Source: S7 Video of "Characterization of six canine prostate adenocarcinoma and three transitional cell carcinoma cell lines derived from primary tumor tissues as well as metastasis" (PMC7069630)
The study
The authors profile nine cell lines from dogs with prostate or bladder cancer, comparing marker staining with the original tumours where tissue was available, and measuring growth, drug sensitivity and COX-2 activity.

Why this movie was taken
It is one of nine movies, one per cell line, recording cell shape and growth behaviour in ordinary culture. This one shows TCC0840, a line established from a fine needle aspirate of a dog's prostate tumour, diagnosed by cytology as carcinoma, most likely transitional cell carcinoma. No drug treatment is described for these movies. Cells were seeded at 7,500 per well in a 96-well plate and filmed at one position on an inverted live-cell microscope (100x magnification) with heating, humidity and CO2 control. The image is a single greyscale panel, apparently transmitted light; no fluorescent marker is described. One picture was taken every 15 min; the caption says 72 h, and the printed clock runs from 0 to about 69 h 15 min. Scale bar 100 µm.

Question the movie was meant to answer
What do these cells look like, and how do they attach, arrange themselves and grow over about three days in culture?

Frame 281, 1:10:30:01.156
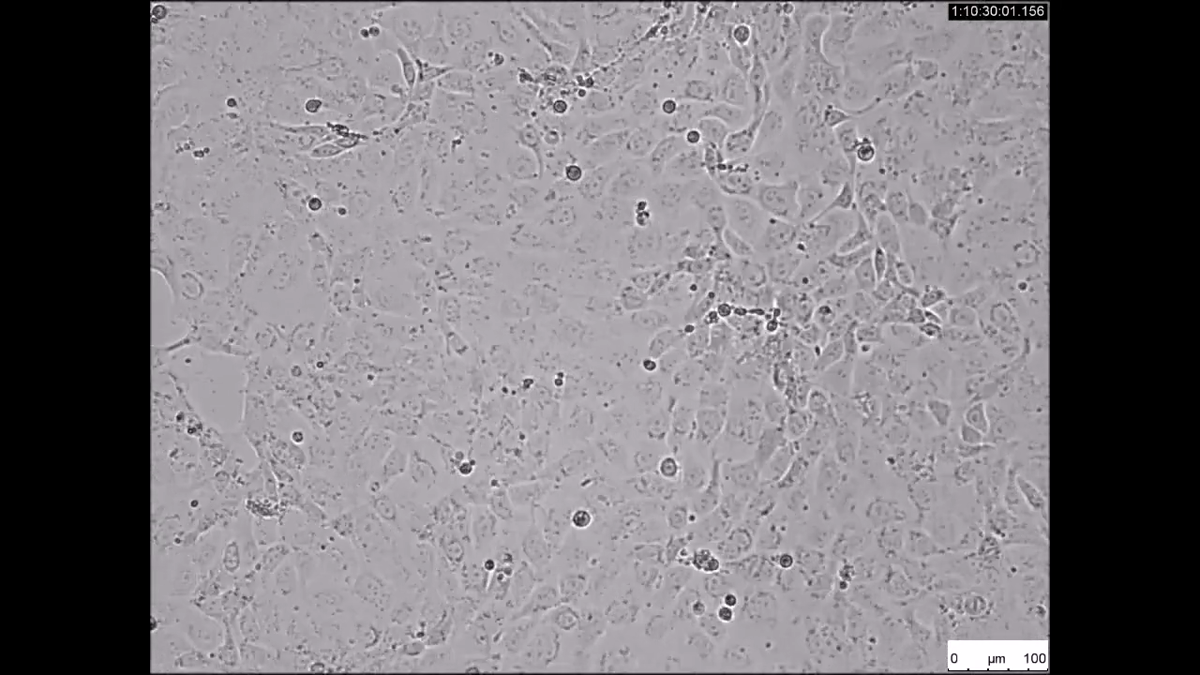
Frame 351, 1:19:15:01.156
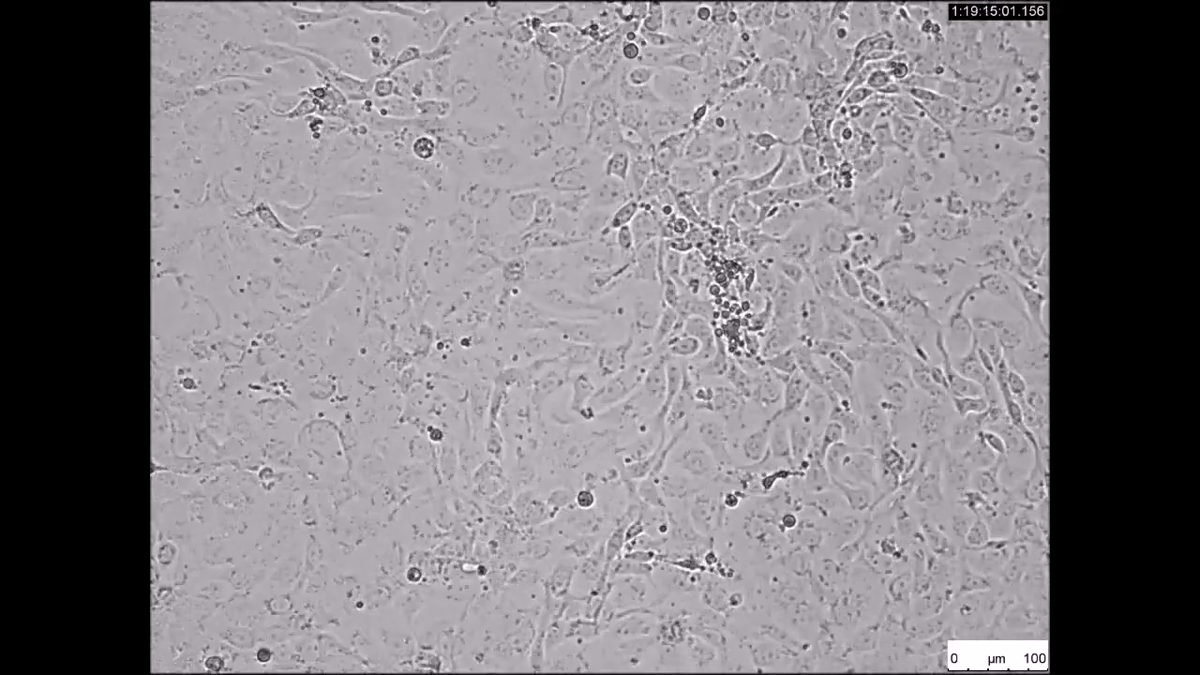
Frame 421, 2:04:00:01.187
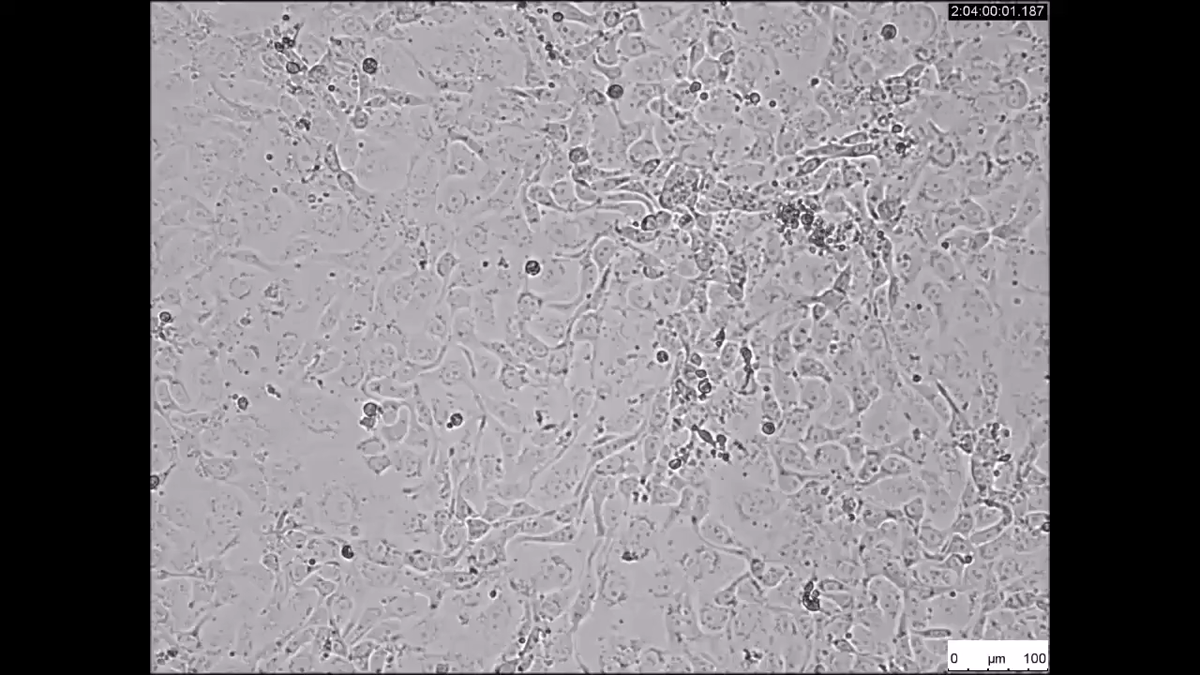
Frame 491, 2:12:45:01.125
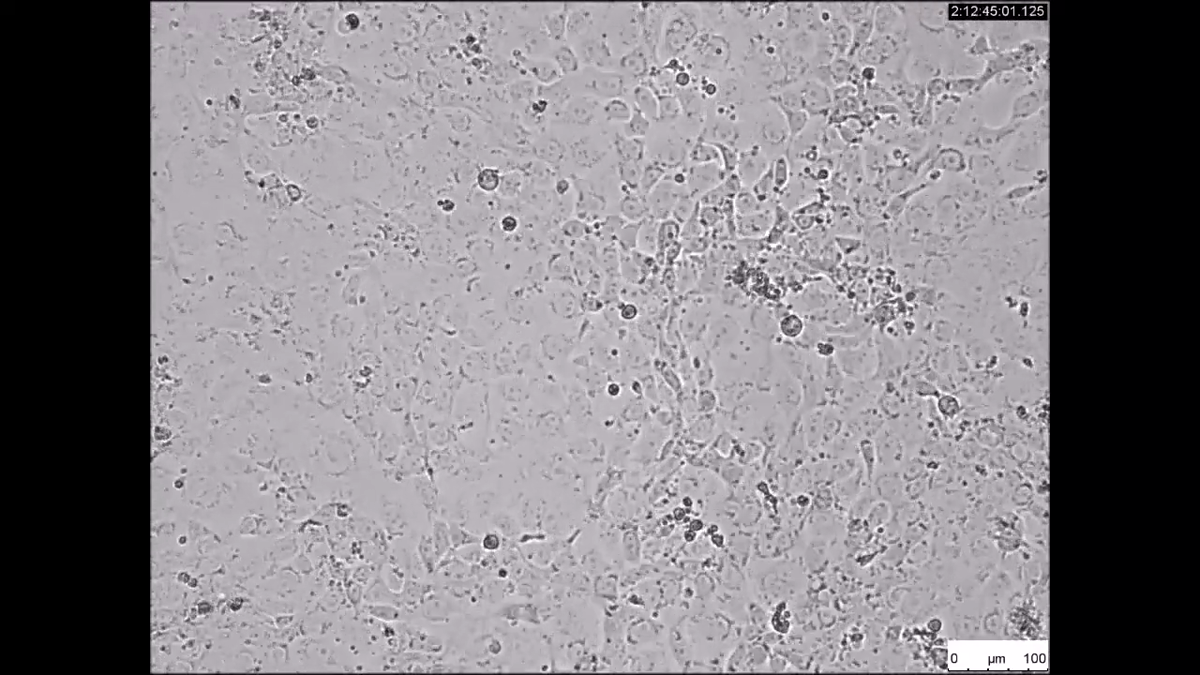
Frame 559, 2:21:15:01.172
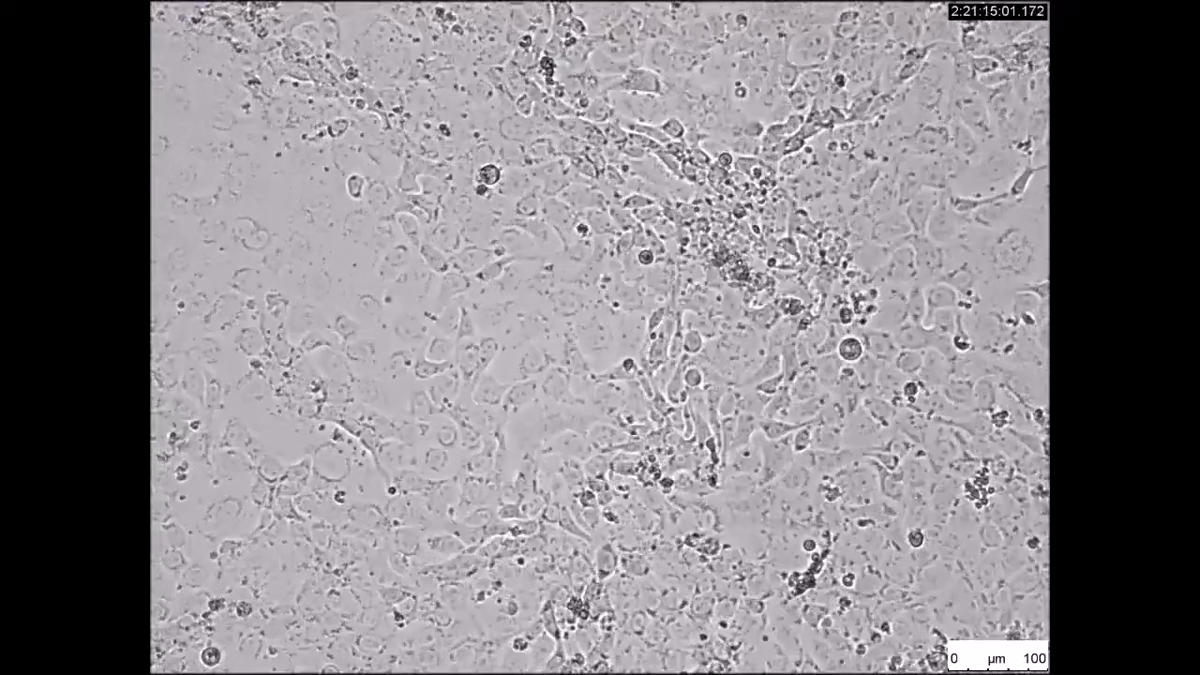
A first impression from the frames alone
Late mitotic-like rounding becomes very long and often ends in blebbing, without any described drug. Seen: early cells usually go from rounding to two daughters in about an hour or less. From about 52 h, one cell with a metaphase-like bar took about four hours to split. At least three large round cells later blebbed apart (about 61.5, 64 and 66 h), two of them after about five hours or more. One pair of daughters stayed round and shrank. Known: cells held in mitosis can die there or after slipping out. Inference: an untreated line moves from efficient to failing mitosis within three days, through spent medium, light dose, crowding that blocks rounding, or inherent spindle or chromosome defects. The cells are well exposed at the top of the sheet, so the timing is clear, but detachment without mitosis is not excluded.

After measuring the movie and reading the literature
Some late round cells stall, then burst
In one film of an untreated dog cancer cell line, 16 of 18 checked early cells rounded up and divided within about an hour and a quarter, but all 5 rounded cells whose fate could be followed after 50 hours stayed round for about 3 to 5 hours: 3 burst into blebs and 2 split into daughters that did not flatten normally.

What is missing comes first. There is no full count of late divisions, no chromatin label, no re-fed well and no unlit control. The movie can show that certain cells are delayed; it cannot give the frequency of delay or its cause.

A dividing cell normally becomes a ball, lines up its chromosomes, splits and flattens again. After removing repeated frames (278 images, 15 min apart) and correcting stage jitter, I made time strips of the strongest round cells. At 0.5-23 h, 16 of 18 are round for about 0.5-1.25 h and split into daughters that soon flatten; 2 are ambiguous and none blebs. A flat cell with a metaphase bar still divides promptly at 49.25-49.75 h.

After 50 h I could follow 5 rounded cells to a fate, and all 5 were slow. One holds a metaphase bar from about 51 to 56 h, turning as it rounds, and splits at 56.25 h. One splits after 2.75 h, and its round daughters come back inside one outline. Three stay round about 4.5-5.25 h and then suddenly bleb, at 61.5, 64.0 and 65.75-66.0 h. The first reader's times therefore hold. Two further cells were unresolved.

Only the 2 that split are proved mitotic. One of the 3 that died showed bar-like stripes beforehand; death in mitosis remains an inference for all 3. Other measurements weaken a general switch: median round-track duration stays at 0.75 h to 60 h, and the share of long tracks already rises at 40-50 h, with debris mixed in. Quick late divisions may be hidden.

Of four other movies opened, two were measured. Both contain long-lasting late round cells, but TCC1506 also divides normally at 53 h and has slow tracks early, while Metadcarc1511.2 gives one late cell round for 14 h. The held metaphase was seen only in TCC0840.

Spent medium with crowding is a plausible cause, since no medium change is described for the movies, but it is untested. Light can prolong mitosis, though without death in the study I opened. Re-enclosed daughters resemble mitotic entosis in untreated human cancer lines; failed separation would look similar.

The source paper describes none of this. It shows that under half of untreated TCC0840 cells are vital at 72 h and leaves the reason open. These deaths happen before any harvesting, so handling is not the only source. The result is a small new case of known behaviour.

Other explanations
1. Detachment or ordinary apoptosis without mitosis: excluded for 2 of 5 (they split), unlikely for #3719, open for A and B. About 35-40% for the blebbing group as a whole.
2. Selection: long-lived spheres are easier to find late than brief flat divisions amid debris. Not excluded; it cannot create the 4-5 h metaphase of #3142 but could make a rare event look typical.
3. Light dose: PMC10620154 shows strong blue light prolongs mitosis, with no death; here one apparently transmitted-light image per 15 min. About 15% as main cause. No unlit control.
4. Intrinsic chromosome or spindle defects in rare cells: does not explain prompt early divisions by itself, but 5 cells are too few to reject a constant rare class. About 25%.
5. Crowding that blocks rounding: late cells do become round, so not in its simple form. About 10% alone.
6. Repeated frames or clock fault: excluded.

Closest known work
Nearest opened: PMC5505699 (passages): in untreated human cancer lines (MCF7, HCT116) mitosis drives entosis, and in Cdc42-depleted cells daughters can engulf each other. Similar: round daughters enclosed again in #3744 and the crescent in #3142. Different: no culture-age dependence or hours-long metaphase in the passages read.
PMC10620154 (opened, passages): light prolongs mitosis; same delay, different exposure, no death.
PMC7069630 (source, passages): same line, high background apoptosis, no mitotic timing.
Abstract only: PMC3149067 (imposed metaphase arrest ends in chromatid scattering), PMC5278668 (death after prolonged mitotic arrest), PMC4696517 (rounding against confinement), PMC9816111 (entosis-like cells with lengthened mitosis).
Left as new: only the case, 5 resolved delayed cells after 50 h in an untreated canine carcinoma line. No such report found in 9 searches (34-37 and their openings), which match titles and abstracts only.

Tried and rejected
Automated durations as proof: medians barely change and late tracks are contaminated. Search for cells appearing from quiet background: mostly drifting debris. Metaphase-bar filter as a rate: works early, not late. Dark vacuolated fast-moving balls at about 42-46 h (#2098, #2193): look detached, not counted. One-frame bar at 57.25 h: not counted. Not run because the call budget was used: complete late division census, size comparison, remaining five movies. Not possible from this movie: chromatin or caspase label, re-feeding, reduced light.

